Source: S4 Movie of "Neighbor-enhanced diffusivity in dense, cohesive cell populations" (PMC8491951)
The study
The authors film MDA-MB-231 human breast cancer cells crawling on a flat culture dish as freely moving single cells, pairs, groups of four and a confluent layer, track them, and compare their movement with a computer model (a cellular Potts model) of self-propelled, adhesive cells.

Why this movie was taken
It shows the groups of four cells (quadruplets), the step between pairs and the full layer. No drug or genetic treatment and no fluorescent marker is described; the paper mentions phase-contrast images, and here cells appear bright on black. The frame is a montage of about 40 small tiles, apparently one quadruplet each, so positions of tiles relative to each other mean nothing. Tiles turn black at different times, probably where that recording ends; the paper does not explain this. Imaging was with a 4X objective every 2 min; the movie may skip frames. The printed clock runs from 0 to 1032 min. Scale bar 100 µm.

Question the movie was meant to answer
How do the cells in a group of four move relative to one another over time, and how does this vary between groups?

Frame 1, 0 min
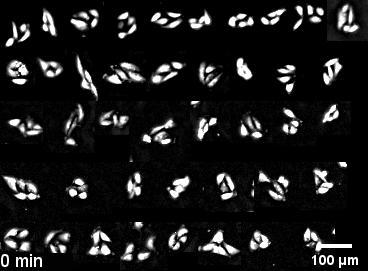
Each tile holds about four MDA-MB-231 cells, a human breast cancer line known from other work to be mesenchymal, with little E-cadherin. They are not indifferent to their neighbours, though: in a related culture study, touching pairs stay bound and rotate steadily, about once per 100 min (PMC8907270). Such cells normally crawl by pushing actin-driven protrusions forward, gripping the substrate through integrins and pulling up the rear with actomyosin contraction. In a quadruplet, each cell's own polarity competes with whatever its neighbours impose: adhesion, blocked space, and perhaps contact inhibition of locomotion, in which touching cells repolarise away from each other. The experiment asks which wins: do the four scatter, swap neighbours, circle one another or travel together?

At time zero most groups are still compact, with cells touching or within about a cell width, though a few are already loosely spaced. Many cells are spindles or teardrops roughly 30–40 µm long, which suggests they are spread and polarised, while others are short and rounded, probably less spread. Arrangements already differ: some cells lie side by side, some form an end-to-end chain, and others ring a small gap. Nothing enforces one packing, as expected if contacts bind cells without locking their positions. A single frame cannot show direction of travel, and the curved, ring-like groups are not evidence of rotation. The unlabelled contrast also hides thin lamellipodia, so apparent gaps may be bridged.

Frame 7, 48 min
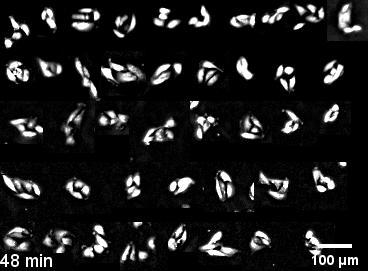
The cells mostly rearrange inside their groups rather than leave them, so over 48 min motility is going into turning, sliding and reshaping. Most quadruplets stay near where they began while their members shift by roughly half a cell length, about 0.4 µm/min. In one group, a stack of parallel spindles plus a cell beyond its end reorients over the second half of the interval into four cells around a small gap. Another cluster also opens into a ring, whereas the end-to-end chain remains a chain and the loosest group does not disperse further.

Several groups already turn as units. In a ring around one dim cell, the outer cells move up one flank, over the top and down the other, while in a group of two long cells beside two short ones all four drift round the same way. Both turn counterclockwise as displayed, by very roughly 25–60°, and the cluster that opens into a ring turns clockwise by about 30°. Probably each cell keeps crawling by its own protrusions and is deflected along its neighbours' flanks, so that all four follow one another. Independent random repolarisation would rarely move all members the same way, but 48 min is too short to show that the circling lasts.

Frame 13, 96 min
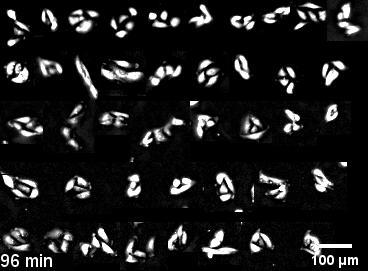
The quadruplets are now diverging: some loosen while others stay packed and circle, and most still stay near their starting place. In one compact group, two spindles lying side by side with a third cell nearby come apart around 72–80 min, leaving four cells in an open arc. In another, the outermost cell pulls away by roughly 20 µm, about 0.4–0.5 µm/min, while a dim, stretched body still links it to the rest. An elongated group also draws apart into two pairs. The end-to-end chain does the opposite: by 56 min some of its members have slid alongside each other into a narrow bundle, and they hold that alignment.

Neighbour contacts therefore give way within tens of minutes when traction pulls cells apart, though the stretched link, if not just a retracting tail, suggests that adhesion resists.

Where contacts hold, circling persists. The cluster that opened into a ring turns a further 70–80° clockwise, and one crowded rosette turns about as far counterclockwise. The ring around a dim cell and the group of two long and two short cells each add roughly 25–50° in the sense they began. Continuing in one direction fits cells that follow each other's flanks with persistent polarity better than random repolarisation. In models of confined epithelial sheets, polarity that aligns with a cell's own velocity is enough to produce such coherent rotation (PMC4686989).

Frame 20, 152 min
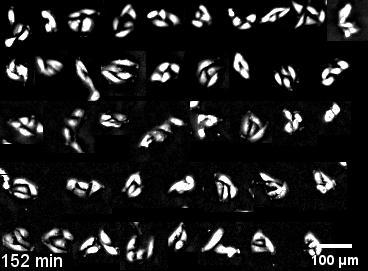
The quadruplets keep interconverting between packed and open arrangements, so neither looks like a stable end state. A zigzag chain closes into a compact foursome, while another tight group unfolds into a chain. The bundle of aligned spindles is giving way: its end cell rounds up while a thin tether still joins it to the others, and another cell later slides toward that tether. This suggests that attachment outlasts alignment, though the tether could be a trailing tail.

Circling also continues, and in one group it ends in an exit. The clockwise ring turns another 35–50°, then a cell arriving at its flank reaches outward from about 112 min instead of following round. By 136 min that cell is fan-shaped, probably with a broad lamellipodium, and its former ring becomes a row. Probably its front found open substrate and left the orbit. The ring around a dim cell and the crowded rosette keep turning counterclockwise by about 40° each.

Beside one ring, a spread cell abruptly rounds between 104 and 112 min, stays round for about 30 min, then becomes irregular and possibly two-lobed. This fits mitotic rounding and perhaps division, but two daughters are not resolved. It appears to be a fifth cell, and the ring's four members stay together as it shifts away.

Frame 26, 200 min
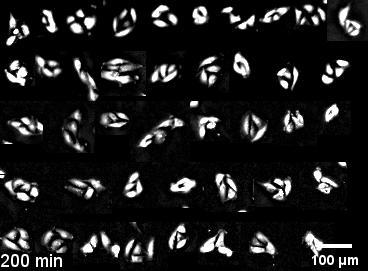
Separation in these groups is often reversible. The end cell of the former bundle is almost cut off at 168 min, lies against its neighbours again by 176 min and stays there, while by 192 min the cell at the opposite end is rounder and projects outward. A lasting tether or renewed protrusion toward the group could bring a cell back; the first would support attachment outlasting alignment, but the contrast cannot tell them apart. The fan-shaped cell in the row does not escape either: it draws out into a spindle by about 168–176 min, and its group becomes a tighter, overlapping bundle.

Elsewhere contacts open. What looked like one long spindle resolves from 168 min into two side-by-side cells that splay into a V, and another group sheds a cell to its edge. Meanwhile one small cluster closes into a ring.

Not all of this is random exchange. The group of two long and two short cells and the ring around a dim cell continue counterclockwise by roughly 25–35°, as they have since the start, and a foursome of short spindles around a gap begins to turn clockwise by about 30°. Probably contacts are too weak to fix positions but strong enough to keep cells within reach, so a group with matched polarities circles while one with mismatched polarities opens.

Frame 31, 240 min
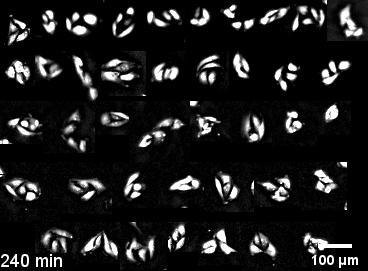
The quadruplets keep breaking and remaking contacts, now partly as pairs. One zigzag chain stays connected until about 232 min, then by 240 min is two pairs separated by a gap of very roughly 20 µm. An opening this quick, after a slow lead-up, fits a stretched link letting go and recoiling rather than steady crawling apart, though a thin bridge could remain unseen. Elsewhere two separated pairs do the reverse: their cells elongate and meet tip to tip by 232–240 min. One ring unrolls into an open row, and another compact group loosens into an arc.

Sustained circling is clear in other groups. The clockwise foursome sweeps about 60° in these 40 min: a cell low on one flank climbs that flank while the top cell passes over to the other. The crowded rosette turns a similar amount counterclockwise, and three cells beside a stationary spindle begin to chase one another counterclockwise by 30–40°. At over 1°/min, the faster of these would complete a circuit in four to five hours. Adhesion seems both to delay separation and to hold these cells in orbit.

In one compact group, an elongated edge cell rounds up between 208 and 216 min and stays compact beside its neighbours. This may be mitotic rounding, but no division is visible, and weakened substrate adhesion could look similar.

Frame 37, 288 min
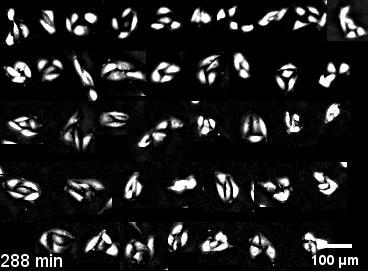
Closing now features strongly among the rearrangements, often through cells bending around or sliding along one another. The clockwise foursome, briefly an open arc, draws together by about 264–272 min and ends with a curved cell capping the others. That cell has climbed the group's flank to reach the top, so the cap is a stage of the circling. Another arc wraps around a central cell, and a three-armed group collapses within about 16 min. Probably a cell meeting a neighbour is steered along its flank, with adhesion holding the contact; partial retraction of protrusions could also compact a group.

The opposite still happens: a compact group loosens from about 256 min, with one cell ending up beyond its former edge. The chain that split into pairs has not rejoined, and its pairs have themselves loosened into four spaced cells, so restored contact is not guaranteed.

The crowded rosette takes on a pinwheel-like tilt at about 264 min and turns some 60–80° counterclockwise over this interval, the sense it has kept since the start, so coordinated turning persists even when its outline becomes irregular. The three cells beside a spindle advance another 30–40° as a curved pinwheel, and a ring of four around a dim central cell starts to turn the same way by 30–45°.

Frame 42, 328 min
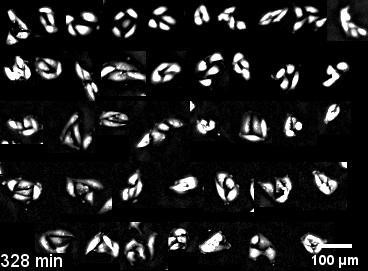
Two opposite moves run side by side here: cells leave a crowded interior for the rim, and spaced cells find each other again. In the foursome under a capping cell, the inner cell is pushed or crawls outward from about 304 min, and by 312 min all four surround a gap. Filling open substrate next to a blocked interior would do this, as would repolarisation away from contacts. A tight neighbouring group loosens into four separated cells over the same period, turning about 30° counterclockwise as it does.

Conversely, the spaced foursome that is probably the split chain draws back into a loose cluster by 304–328 min, so that separation was not final. In another chain, the rounded end cell becomes a spindle and lies alongside a neighbour, leaving two aligned pairs.

The ring around a dim central cell advances by another eighth of a turn or so, all four cells the same way, continuing the previous interval's turn. The three-cell pinwheel also carries on, by 25–30°, and a compact group that had barely turned now goes faster, by 50–70°. The capped foursome instead pauses and slips back slightly. Circling can therefore start, persist and stop independently in each group. Some well-spread groups barely change, so mobility differs between quadruplets.

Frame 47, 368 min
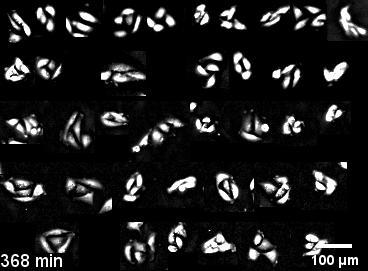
Proliferation may now be adding to the rearrangement. In the group of upright spindles standing on a flatter cell, the outer spindle rounds abruptly between 336 and 344 min and is still a ball at 368 min, while its neighbours stay spread. This fits mitotic rounding, with cortical tension rising as adhesions shrink, but division is not yet visible and detachment could look similar. A chain's tapered end cell separates into two linked bodies by 344–352 min, leaving a small round one at the tip. Without a clear rounding phase, division is doubtful; two overlapping cells coming apart, or a shed fragment, remain possible.

Crawling still drives opposite outcomes. Three spindles close into a triangle around a fourth cell, probably each steered along its neighbours' flanks, while two compact clusters open out.

Circling is sustained in several groups. Around the dim central cell, all four outer cells advance for a third interval running, by a further 25–35°, making roughly a quarter turn or more since 240 min. A compact foursome turns another 45–70° counterclockwise, and the three-cell pinwheel about 25°. Direction kept for over two hours is longer than a chance match of random steps would readily explain.

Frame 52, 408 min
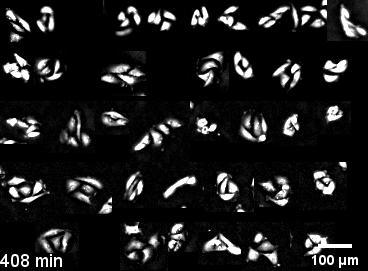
Division now looks likely in the upright-spindle group. Its rounded cell is already two-lobed at 376 min, and by 408 min a spindle and a compact body lie where it stood, while the neighbours remain spread. This fits mitotic rounding followed by one daughter respreading before the other, so this quadruplet is probably now five cells. The chain's two-part end instead becomes a single tapered body by about 392–400 min. That weakens division there, and overlap or a transient constriction fits better.

Crawling keeps unpacking and aligning cells. A fan-shaped cluster opens into a chain, while the compact bundle draws into one curved rod roughly 110 µm long, probably by cells sliding end to end with contacts holding. The triangle still encloses its central cell, so confinement can last tens of minutes.

The ring with the dim central cell keeps turning counterclockwise, by about 40°, but unevenly: its upper cells move on and the dim cell shifts toward the rim, while the lowest cell lags. The compact foursome adds about 30°, and the clockwise foursome resumes its turn by roughly 20°. A group can thus shear as it circles, probably because each cell drives itself and the four are not locked together.

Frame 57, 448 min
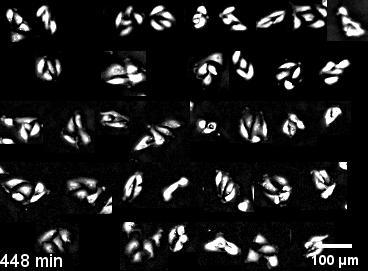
Enclosure and alignment both prove temporary in these groups. The triangle around a fourth cell opens by 440–448 min, and the group with the dim central cell loses its enclosed centre as a bright cell emerges at the rim. Either the inner cell crawled out or its neighbours parted. The capped group also unfolds into a fan. Conversely, one zigzag chain packs side by side, and a cluster enclosing a central spindle tilts progressively and draws out into an oblique bundle, so turning and realignment mix there.

Two groups circle more plainly, in opposite senses. The foursome that had circled clockwise turns another 35–55° that way, and the compact foursome about 50° counterclockwise, its fifth interval-long stretch in one direction.

The curved rod shortens slightly and becomes a dumbbell, probably as cells bunch at one end while contact persists. In another group, a spindle over 90 µm long shortens markedly, mostly after 424 min, consistent with a stretched cell releasing one end and contracting.

The upright-spindle group still contains five bodies; the compact one has slid beneath its neighbours. That supports division, although the second presumed daughter has not visibly respread.

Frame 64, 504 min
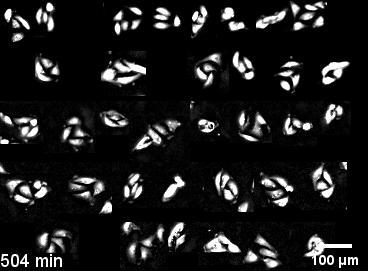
Neighbour exchange continues, with some cells leaving and others closing up. One rounded cluster unpacks from about 488 min into three parallel spindles, with the fourth standing apart at their ends. A zigzag chain separates into two compact pairs by 504 min, while another wraps around a gap as two cells line up end to end. Weak contacts probably guide cells along flanks without fixing partners.

In the upright-spindle group, the compact body beneath its neighbours draws out into a long spindle by 480–504 min. That fits the second presumed daughter respreading, and strengthens the case for division. Elsewhere, what seems to be one edge cell is round at 456–464 min, elongated at 480–488 min and round again farther out by 504 min. Rounding alone is therefore poor evidence of mitosis; weakened adhesion or retraction could produce it.

Coordinated turning goes on in other groups. One small, tight ring turns clockwise by 55–65°, its cells uncurling from the rim as they go, and the group that had ringed a dim cell turns about 40° counterclockwise even without its enclosed centre. One upright stack tilts counterclockwise by a few tens of degrees and opens into a ring, so what looks like realignment may be the start of circling.

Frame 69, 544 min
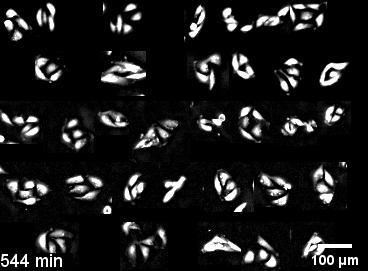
Neighbour exchange is now clear in the foursome that had split into two pairs. A cell from each pair closes the gap, making a stack of three, while the remaining cell is left at the edge by 544 min. Contacts therefore reform readily but need not restore the old partners, consistent with weak adhesion and independent repolarisation.

The dumbbell grows a side arm from about 520 min and stays Y-shaped, so its cells had not fused into one fixed axis. Probably one cell crawls off a neighbour's flank while staying attached. A tight little cluster opens faster, mostly by 512–520 min, into two linked pairs. Elsewhere one rounded cell flattens back into an aligned bundle, and several spindles close into a U-shaped ring.

Other foursomes circle without exchanging places. The former upright stack, now a ring of four, turns 30–50° counterclockwise in these 40 min, and the small tight group turns almost 50° clockwise. Since both senses occur at once, the turning is driven within each group and is not drift of the dish.

The edge cell that had rounded twice becomes irregular and possibly lobed by 528–544 min. Division is possible, but so are blebbing or partial respreading. Two groups' recordings end here, leaving their outcomes unknown.

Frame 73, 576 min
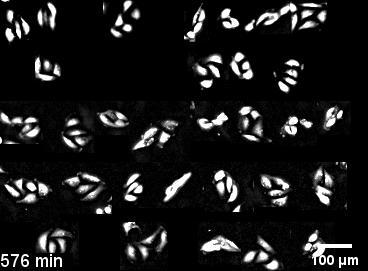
Alignment and separation still compete, and the Y-shaped group shows that a side branch is reversible. Its arm swings back against the main axis by 560 min, and the group then draws out into a rod of roughly 115 µm. The branching cell probably repolarised along its neighbours' flank while weak adhesion held it there. Another cluster fans into four nearly parallel spindles.

Elsewhere, packed cells come apart. One group is a pinwheel at 568 min, but by 576 min its lower cell has shortened and stands clear. Release of a stretched contact or rear retraction would fit that speed. The pinwheel had been turning slowly counterclockwise, so the release breaks its shape while the cells are still advancing. A tight cluster also loosens into several compact bodies.

The ring that grew from the upright stack turns a further 35° or so counterclockwise within 32 min, about 1°/min, each cell sliding along the next, and a smaller curled group follows the same sense by 20–25°.

Just outside one quadruplet, a round cell is replaced by two similar round bodies by 568 min. Division is likely, although a second cell could have entered at the tile's edge. Two more recordings end after 560 min.

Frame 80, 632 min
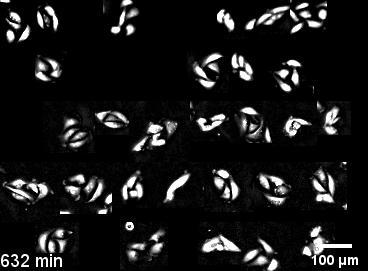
Circling, pair formation and wrapping around a gap now run together. The U-shaped group closes into a ring while all its cells advance about 55° counterclockwise, so the closing is part of a turn already under way. A smaller curled group turns about 30–40° the same way, and the cells of a narrow stack wheel round one another by a similar amount. Probably each cell is steered along the flank ahead of it, which carries the whole ring round.

In the fan of nearly parallel spindles, the outer spindle shortens abruptly between 616 and 624 min while two neighbours steepen side by side, leaving two pairs. That speed fits rear release and contraction after slower crawling. A stack of four also opens into a ring. In another stack, the three lower cells tilt steadily counterclockwise by about 30° while the end cell keeps its place; this group has turned slowly that way since before 500 min, so partial circling fits better than a single realignment.

The loosened tight cluster draws back together, and the rod narrows and kinks yet stays joined, so attachment tolerates reshaping. Beside one quadruplet, a spread cell rounds by 624 min; mitosis or detachment could explain it. Two more recordings end.

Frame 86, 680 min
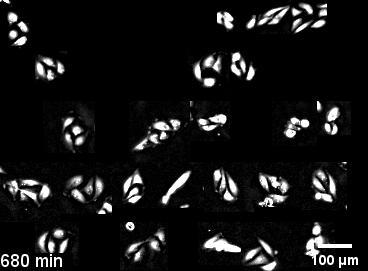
Several quadruplets open as stretched contacts fail, while others keep circling. In one ring, the elongated cell closing the rim shortens from about 656 min, trailing a thin strand toward its neighbours; by 672 min it is compact and the strand is gone. Rear release and contraction fit, though the strand could be either an adhesive tether or a retraction fibre. Another ring, briefly tight and triangular, loosens into four bodies around a gap, and a crowded bundle also opens.

Contacts still guide alignment. A capping cell turns off the end of its group and comes to lie along a neighbour's flank, leaving three near-parallel spindles, while the kinked rod straightens without breaking. In one stack the lower spindles keep turning, by about 25°, then surround a compact cell by 680 min.

The ring that had been U-shaped turns a further 30–40° counterclockwise as it tightens, making roughly half a turn since 500 min, and a smaller curled group advances about 30° in the same sense. Circling on this scale needs contacts that slide without parting.

A curled cluster resolves into rounded bodies, and a small pair appears in another group; overlapping cells separating is as plausible as division. Five recordings end.

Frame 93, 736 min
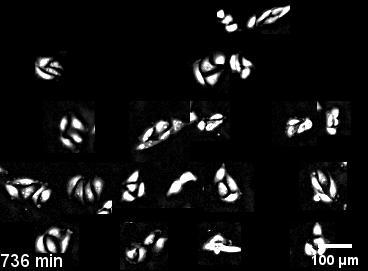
These quadruplets keep trading elongation for side-by-side packing. The rod buckles: a side bulge appears by 696 min, the body thickens and roughens by 720 min, and by 736 min it is a bent, two-lobed mass about a fifth shorter. Probably cells that were end to end slide back along each other while contacts hold, though contraction could contribute.

In the upright stack, the thin middle spindle shortens and broadens, mostly between 704 and 720 min, and the four cells form a ring. Rear release and contraction would fit that speed. In another ring, the compact cell at the rim pushes inward and spreads into a wedge, narrowing the gap.

Alignment also recovers: two pairs, probably the former fan, slide into four parallel spindles, so pairing was temporary. A rounded group likewise becomes an oblique stack, but it turns another 30–40° counterclockwise on the way, continuing hours of circling in one sense. A smaller group turns even faster, by 40–50°, as its cells pull apart and close up again. Circling therefore survives changes between ring and stack. Meanwhile one tight cluster strings out, and a ring loses its enclosed cell as its members separate around a gap. Four recordings end.

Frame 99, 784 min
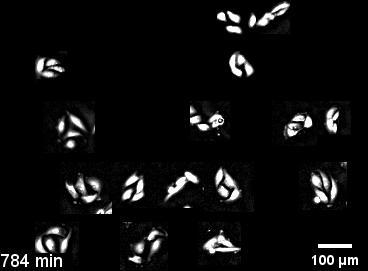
The quadruplets again lose packings they had just gained, and the former rod shows that its compaction was reversible. Its bent mass narrows by 744 min, kinks with a crosswise head around 760–768 min, then draws out into a tapered chain with separate cells showing by 784 min. The cells probably slid back along one another while staying attached.

The four parallel spindles lose their alignment within about 24 min, as one ends up lying across the others' ends. The triangle's enclosed cell joins an oblique two-by-two stack, so enclosure again proves temporary.

In the group of four around a gap, three cells lengthen into a triangle while the fourth rounds at its base by 784 min. In a small stack, two oblique spindles draw together and a round body, bright-rimmed under this contrast, stands out by 776–784 min. Mitotic rounding is possible in both, but retraction or overlap also fits, and no division is visible.

Two compact groups go on circling counterclockwise by 25–30° each, one as a stack of wedged spindles and the other around a small gap. Both have kept that sense for several hours, which argues for a self-sustaining arrangement of polarities. One capped group barely changes. Four recordings end.

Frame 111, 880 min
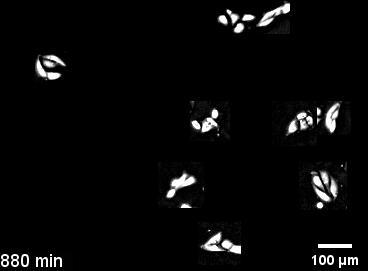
Another quadruplet now circles visibly: all four cells advance one place around a shared centre between 784 and 848 min. The left-hand cell moves to the bottom, the bottom cell to the right side and the right-hand cell to the top, while the fourth shifts outward to the left. That is an eighth to a quarter turn, steady and counterclockwise as displayed, which random repolarisation would less readily produce. Probably each cell's front follows its neighbour's flank while adhesion keeps the ring together. A cell arriving from outside lies alongside by 832–848 min, then the recording ends, so persistence is unknown.

It is not alone. The ring that began as an upright stack turns a further 40–50° and has now come round by well over half a turn since 500 min, and two other compact groups add 25–35° before their recordings end, all in the same sense.

Other groups rearrange without circling. The former rod bunches again, mostly by 864 min, with spindles side by side and one cell at the end. The bright-rimmed round body appears doubled at 832 min, strengthening the case for division, though overlap remains possible. Beside the upright spindles, a small round body drifts free without respreading. Seven recordings end, including that of the triangle's rounded cell, leaving its fate unresolved.

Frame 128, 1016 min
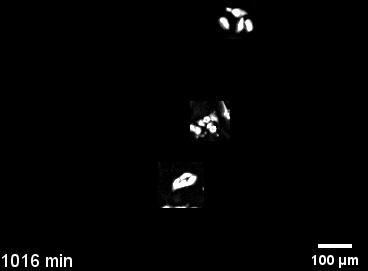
Rounding now dominates one quadruplet, while the other two surviving groups still rearrange by sliding. In the first, several cells round up one after another, and by 1016 min six or more small, bright-rimmed bodies lie clustered. Successive divisions could explain the count, but cells also arrive at the edge of the view and no division is clearly resolved. With so many rounded together, shared loss of adhesion or declining health is at least as plausible.

The former rod pulls its end cell in by 904 min, lets it project again by 928–968 min, then closes around a narrow gap, so attachment outlasts repeated extension. In the spaced group, two cells turn and align flank to flank while a third stays apart.

Before its recording ended, one round cell respread beside a neighbour without an obvious division, while a curved bundle splayed into a V. Six recordings end, and none of the three remaining groups shows sustained circling.

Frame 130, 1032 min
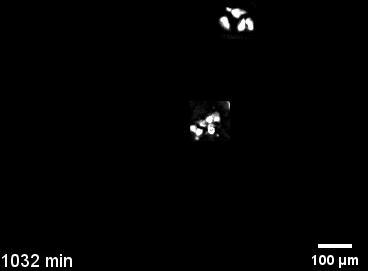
The last groups keep adjusting contacts locally, and none shows sustained circling. In the spaced quadruplet, the inner cell of the flank-to-flank pair shortens and broadens as the pair's upper ends lean together, while the other two cells barely move. Local protrusion and weak adhesion probably suffice here. The former rod's end cell becomes more distinct from the three around a small gap by 1024 min, but then its recording ends, so whether it separates is unknown.

The rounded cluster stays rounded: two neighbours stand slightly farther apart while two others overlap more, and none clearly respreads. Reduced substrate adhesion or poor health fits, but 16 min is too short to exclude mitosis. An elongated cell nearby largely withdraws from view within 8 min, faster than the crawling measured earlier, so tail release and contraction are likely.

Overall, these quadruplets exchange neighbours and separate reversibly, and about half of them also circled by a quarter turn or more, some for hours. The survivors are among the groups that turned least, so they are a poor guide to the rest.

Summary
These MDA-MB-231 quadruplets behave as individually motile cells held loosely together. Probably each cell protrudes, grips and contracts along its own polarity, while neighbours block its path, steer it along their flanks and hold it by adhesion that lets contacts slide. At 0 min most groups were compact, and cells then moved at about 0.4 µm/min. Two behaviours ran side by side. Many groups circled: a ring of four turned clockwise by well over a quarter turn in the first 150 min until one cell left it at 112–136 min, three cells chased one another counterclockwise from about 200 min, and one foursome kept turning from about 500 min to the end of its recording near 890 min. Others opened and closed: a cell nearly cut off at 168 min was back by 176 min, a chain split into pairs at 240 min and regathered by 304–328 min, and the same foursome re-paired with new neighbours by 544 min. Division probably raised one group to five cells between 336 and 408 min. Recordings ended progressively; two groups remained at 1032 min and one at the last frame, 1112 min. That last one is a cluster of rounded bodies, some of which spread again by 1056–1080 min, so rounding there was not simply death.

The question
The movie answers this fairly well. Cells in a quadruplet slide past one another, exchange neighbours and separate and rejoin while staying near their starting place, and in about half the groups (roughly 20 of 42) they also circle a shared centre by more than a quarter turn, at up to about 1°/min. A full turn would take some five to seven hours at the faster rates. Related work reports steady rotation of pairs of these cells, once per 100 min or so (PMC8907270), so foursomes turn more slowly. Groups differ in whether they circle, in how long, and in how open they become: rods, splayed pairs and well-spread foursomes hardly turn, and circling can start, stop or reverse. These angles are estimates from whole-group motion; identities are ambiguous in crowded groups, many recordings end early, and late frames represent few groups. Mechanism is not tested.

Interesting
1. Circling has a preferred hand. Of 19 groups with a clear net turn, 17 went counterclockwise as displayed, and in the companion movie of pairs 37 of 53 did. Cell-intrinsic chirality of the actin cytoskeleton could bias the turn; C2C12 myoblasts on rings are strongly counterclockwise, and latrunculin A makes them mostly clockwise (PMC10942803). I am fairly sure of the bias in these movies, unsure of the cause, and cannot tell whether the display is mirrored. Low-dose latrunculin A, and a known image orientation, would test it.

2. Slow loosening often ends in abrupt shortening, as in the chain at 232–240 min and the fan's outer spindle at 616–624 min. Stretched contacts or rear adhesions may store tension and then fail. I am moderately sure of the pattern, less of the cause. Imaging membrane and paxillin, with traction force microscopy or mild myosin inhibition, would test it.

3. One group stayed joined while changing from a 110 µm rod (408 min) to a Y (520–544 min), a 115 µm rod (576 min), a bent mass (736 min) and a chain (784 min), without circling. Its contacts may be unusually durable, or its cells' polarities may oppose along one axis. The persistence is fairly clear, its cause unknown. N-cadherin imaging and knockdown would test the first.

